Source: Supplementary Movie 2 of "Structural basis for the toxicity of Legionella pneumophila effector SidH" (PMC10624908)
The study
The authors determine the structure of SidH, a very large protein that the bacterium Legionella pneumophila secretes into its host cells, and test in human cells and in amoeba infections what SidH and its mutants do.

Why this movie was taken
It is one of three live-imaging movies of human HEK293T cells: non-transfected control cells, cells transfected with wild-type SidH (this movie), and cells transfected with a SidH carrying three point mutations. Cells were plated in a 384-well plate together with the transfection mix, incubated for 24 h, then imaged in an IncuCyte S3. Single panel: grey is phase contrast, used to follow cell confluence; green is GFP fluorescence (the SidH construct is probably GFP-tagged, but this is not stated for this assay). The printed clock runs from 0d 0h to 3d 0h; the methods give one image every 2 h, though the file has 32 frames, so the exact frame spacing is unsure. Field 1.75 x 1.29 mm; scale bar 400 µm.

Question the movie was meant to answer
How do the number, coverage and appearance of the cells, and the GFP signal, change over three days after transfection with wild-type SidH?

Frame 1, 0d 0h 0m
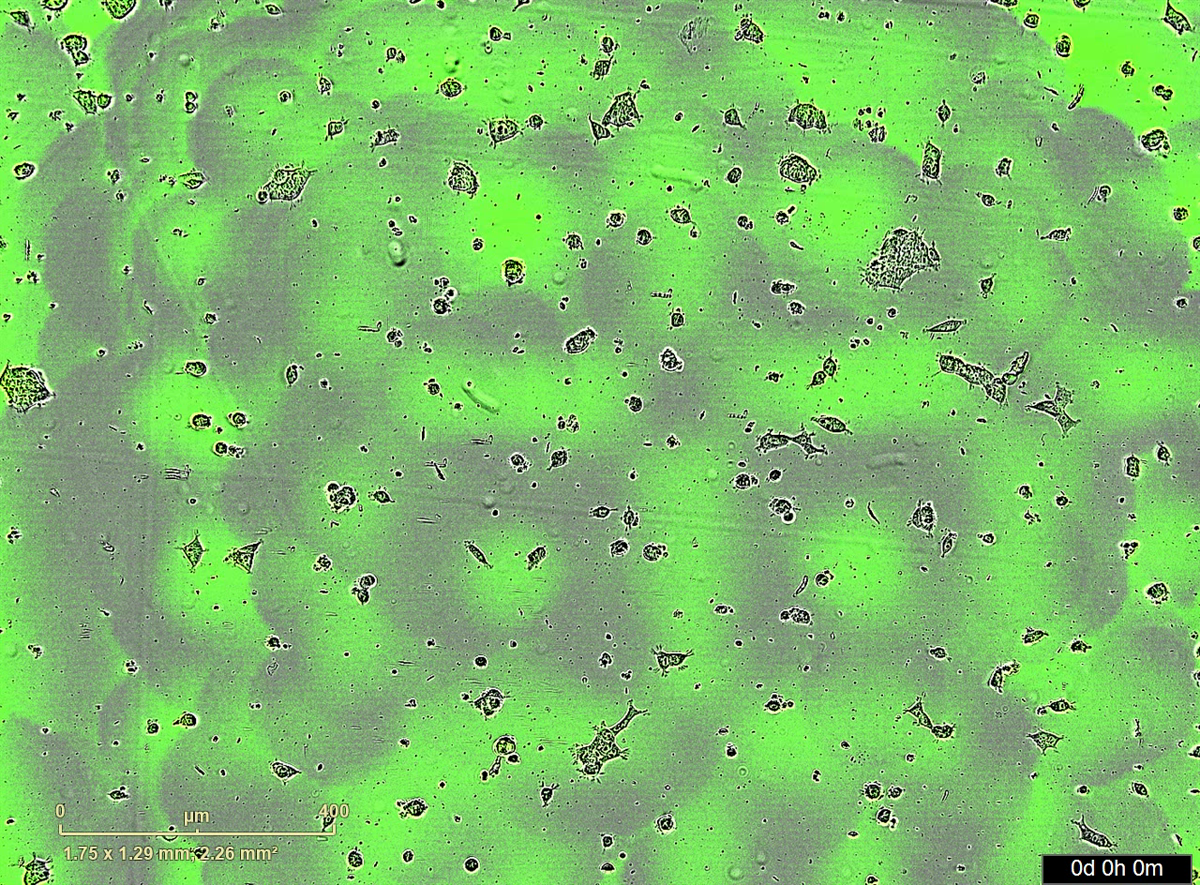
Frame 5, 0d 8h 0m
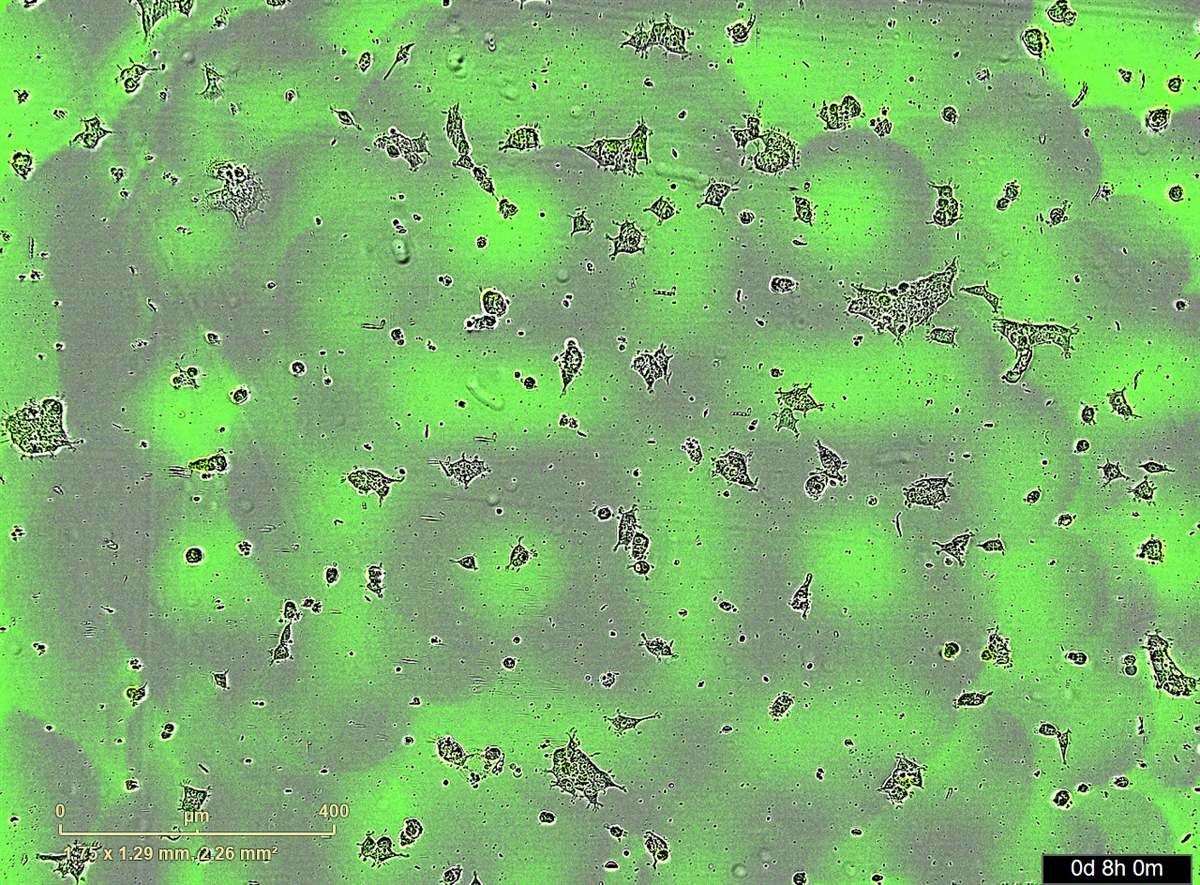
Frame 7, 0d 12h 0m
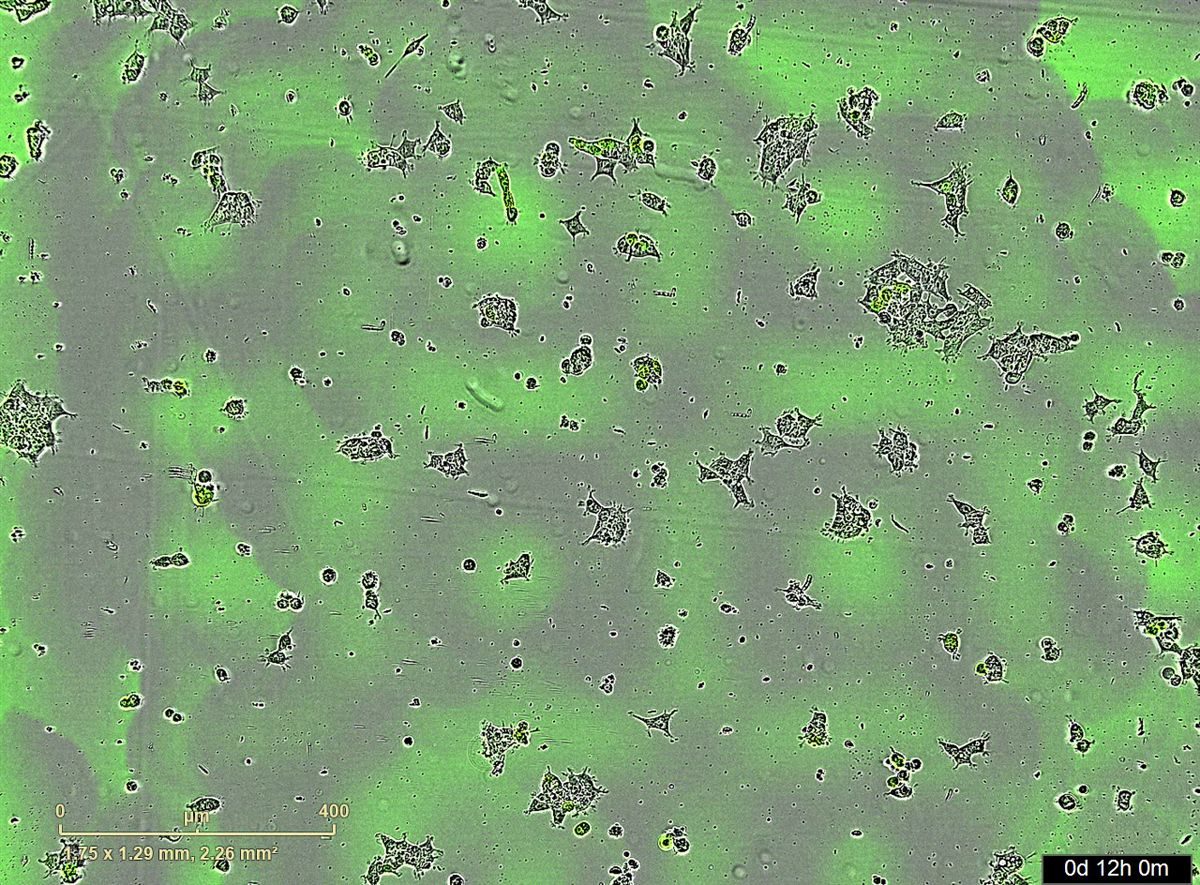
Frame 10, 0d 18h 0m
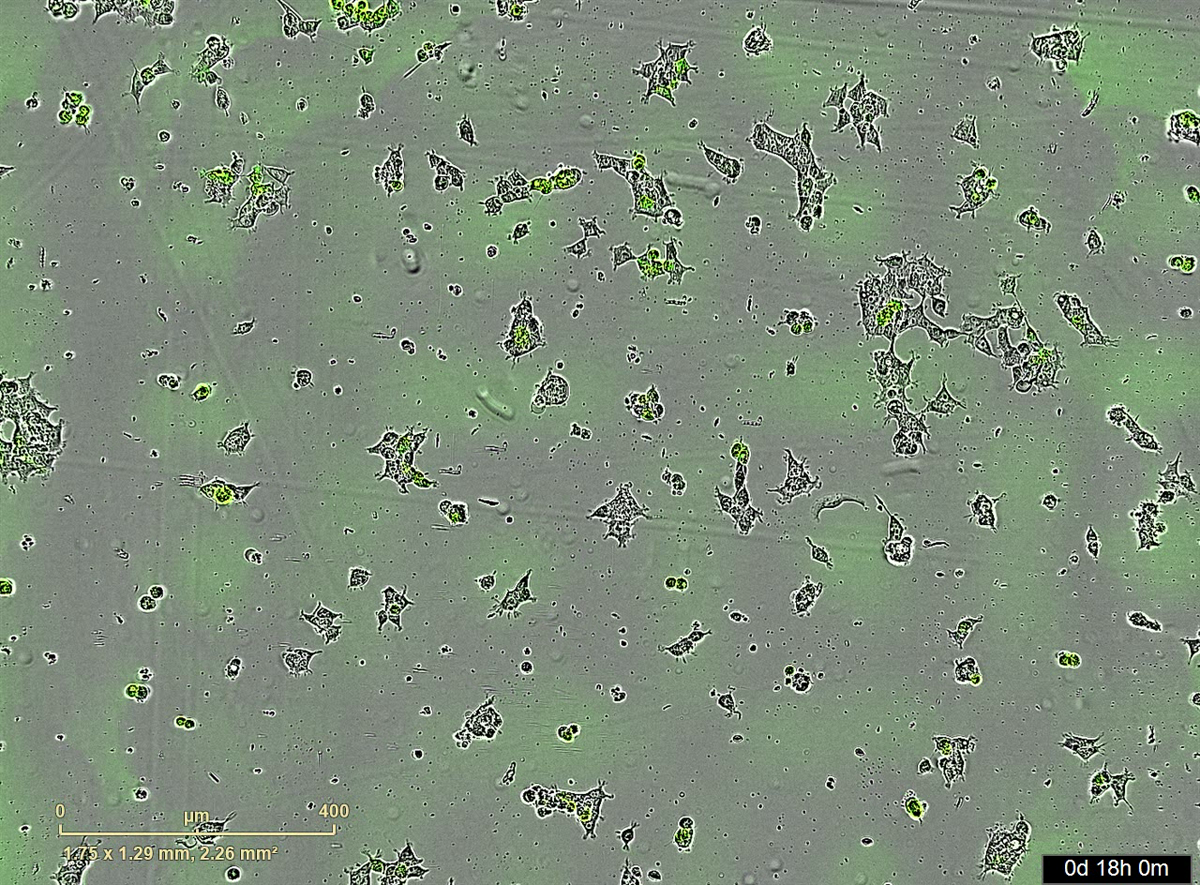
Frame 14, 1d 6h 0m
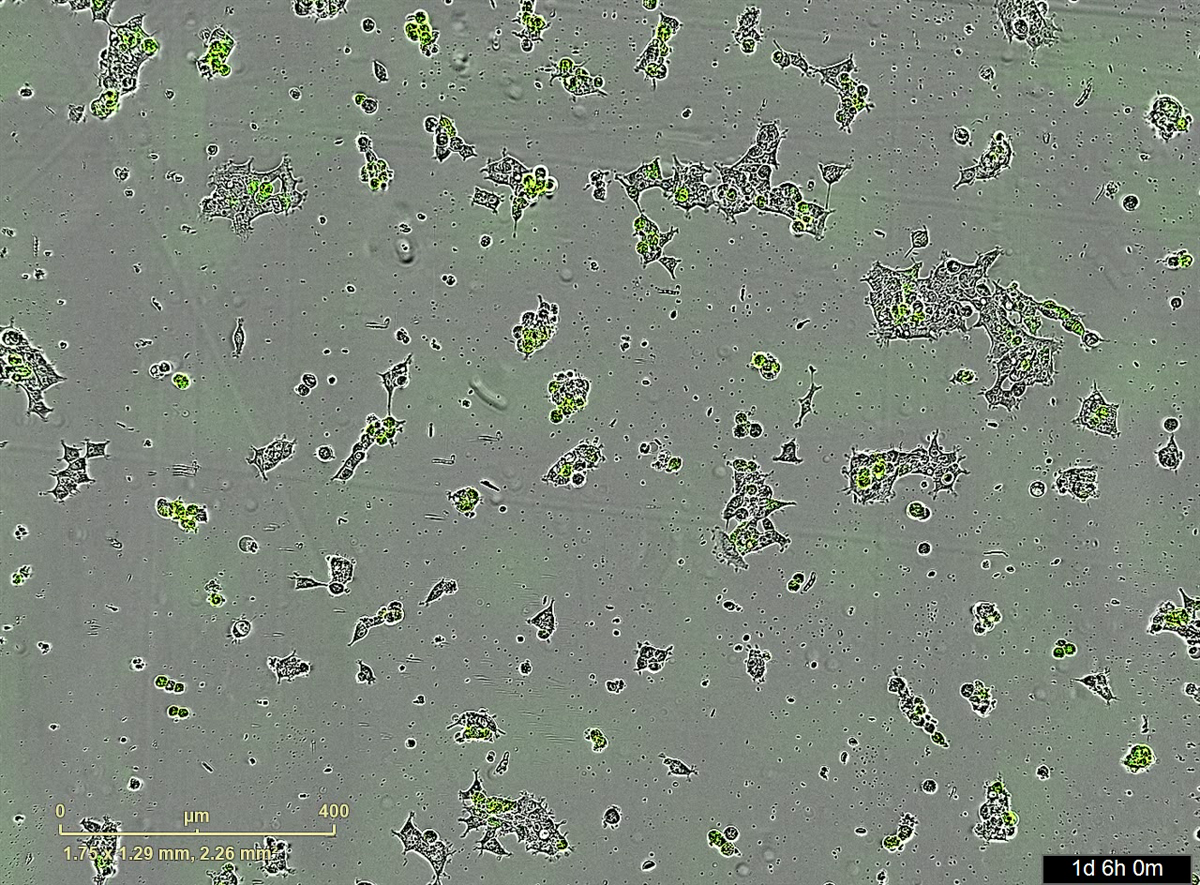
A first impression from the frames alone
The visibly GFP-positive minority is too small to explain the growth deficit, so most dim cells also seem to be restrained. Seen: wild-type SidH cells rise from about 6-7% to 20-23% cover in three days, and GFP levels off at about a tenth of the cell-covered area (both from the notes). Inference: if the dim majority were free of SidH and grew like the non-transfected control, which reaches about 99% from the same start, they alone should have come close to filling the plate. Either many dim cells carry harmful SidH below the GFP detection limit, or expressing cells inhibit neighbours, or transfection stress adds to it. The third option is weakened by the mutant movie (about 86%). The first would mean very high potency and the second a non-cell-autonomous effect; the background describes neither.

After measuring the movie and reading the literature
Dim cells seem to stall with SidH
In one dish of human cells given the bacterial toxin gene SidH, too few cells visibly glow green to explain how little the dish grows, perhaps because many dark-looking cells also carry the toxin in amounts too small to see, which was not tested.

Two tests that this claim needs could not be run: detecting SidH inside dim cells, and growing labelled untransfected cells beside SidH cells. The cause is therefore untested. The growth test that could be run leans toward the claim but is not conclusive.

What is seen, in one field per condition: from similar debris-filtered starts (7-8%), wild-type SidH cells reach 25-27% cover, the tRNA-site mutant 88% and the control 99%. After debris filtering the wild type lags somewhat before 18 h and strongly afterwards.

Can the green minority explain this? The first reader's tenth is correct in pixels. At cell scale, green covers 10-40% depending on settings, 23-29% at the main threshold. At the mutant's rate, at most 19-24% of the 18 h area can have grown freely. With 40% arrested, cover should still reach 46-54%. Area is not cell number, and wild-type clumps pile up, so the gap is real in area and probably smaller in cells.

Directly, larger islands without visible green at 24-42 h show no growth in wild type (-0.001/h, 95% -0.021 to 0.021, n=25 island-windows) against 0.026 (0.011 to 0.039, n=47) in the mutant. The intervals overlap, and islands are counted repeatedly. Several results go against a simple reading: no difference at 48-66 h or among small islands, and greener wild-type islands do not grow more slowly than dim ones.

The likeliest cause, by inference, is that dim does not mean untransfected. Of wild-type lineages of at least 400 pixels, 0 of 25 stayed green-free over 24-48 h, though 4 of 20 did over 50-72 h, and 18 of 35 with small objects included. Fig S12C shows toxic full-length SidH as the faintest band, but the filmed mutant is not on that blot, and the toxic co-expressed halves in Fig S12A are clearly visible. Green area is no lower in the wild-type movie than in the mutant at 38 h. In PEI transfections, product-negative cells can carry plenty of plasmid (PMC7094759); that is the nearest known result.

A bystander effect stays possible: dim islands near green cells tend to grow less, but the mutant shows the same.

The paper plots the deficit (Fig S12E) and shows GFP images (Fig S12D); in the passages read, it does not split dim from green. What is left is a modest caution: GFP-dim cells in this well are not a safe internal control.

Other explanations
1. Neighbour effect (contact or released factor): about 13%. For: dim WT islands within 58 um of green tend to grow less than farther ones: 0-12 h -0.016 (n=9) against 0.028 (n=45) at threshold 25, non-overlapping intervals; 24-42 h -0.001 (n=13) against 0.015 (n=27) and 48-66 h -0.017 (n=4) against 0.019 (n=26) at threshold 12, overlapping. Against: reversed at 12-18 h (0.039, n=5, against 0.026, n=16); the mutant shows the same trend (0-12 h -0.009 against 0.011; 24-42 h -0.002 against 0.015); 0-12 h green is mostly medium glow (all). A factor in the medium is untested.
2. Measurement only (green undercounted, piled cells hiding growth): about 10%. Contributes for certain: 10% in pixels is 10-40% at cell scale. Against: 40% still does not close the gap. Cell number was not counted.
3. Transfection stress or different plasmid dose in this well: about 7%. For: mutant slower than control (0.032 against 0.049/h), and dim small islands grow poorly in both transfected wells. Against: the mutant had the same protocol and reaches 88%.
4. Fewer viable founders: about 5%. For: WT already lags over 0-18 h after debris filtering; area does not show viability. Against: matched starting cover, and rate falls further later; Fig S12E repeats the deficit, n=3.

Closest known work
Nearest: PMC7094759 (opened, passages): in PEI transfection, product-negative cells are not plasmid-free. Same: reporter-negative is not untransfected. Differs: virus-like particles and GFP in suspension cells, no toxin. Left as new: only the application to SidH, that the green minority is too small for the deficit.
PMC10624908 (source, opened): same wells and deficit; dim and green cells not separated.
PMC2964639 (opened, passages): killing by GFP-BAX saturates at low expression. Differs: BAX, drug trigger, colon cancer cells.
PMC12434679 (opened, passages): cells with high plasmid content detach. Differs: beta cells, electroporation.
PMC2996335 and PMC9942577 (opened, keyword passages): LubX/SidH in infection and flies; SidI toxicity; no dim-cell analysis found.
Six searches, mostly broad, found no such report for SidH.

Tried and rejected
Long tracking of never-green lineages: too few large ones in WT for a rate. Distance-to-green test: too few islands, mixed, same trend in the mutant; part of its printout (threshold 25 after 12-18 h) was cut off and not seen. Small islands: no WT-mutant difference, probably many rounded or dead objects (inference). Counts of green spots (68 at 24 h, 133 at 72 h in WT): dropped as evidence, since spots also rise in the mutant and can split. Share of area in green-containing islands: not specific to WT. GFP in the control and before about 20 h: unusable because of glow. First segmentation: inflated by debris.

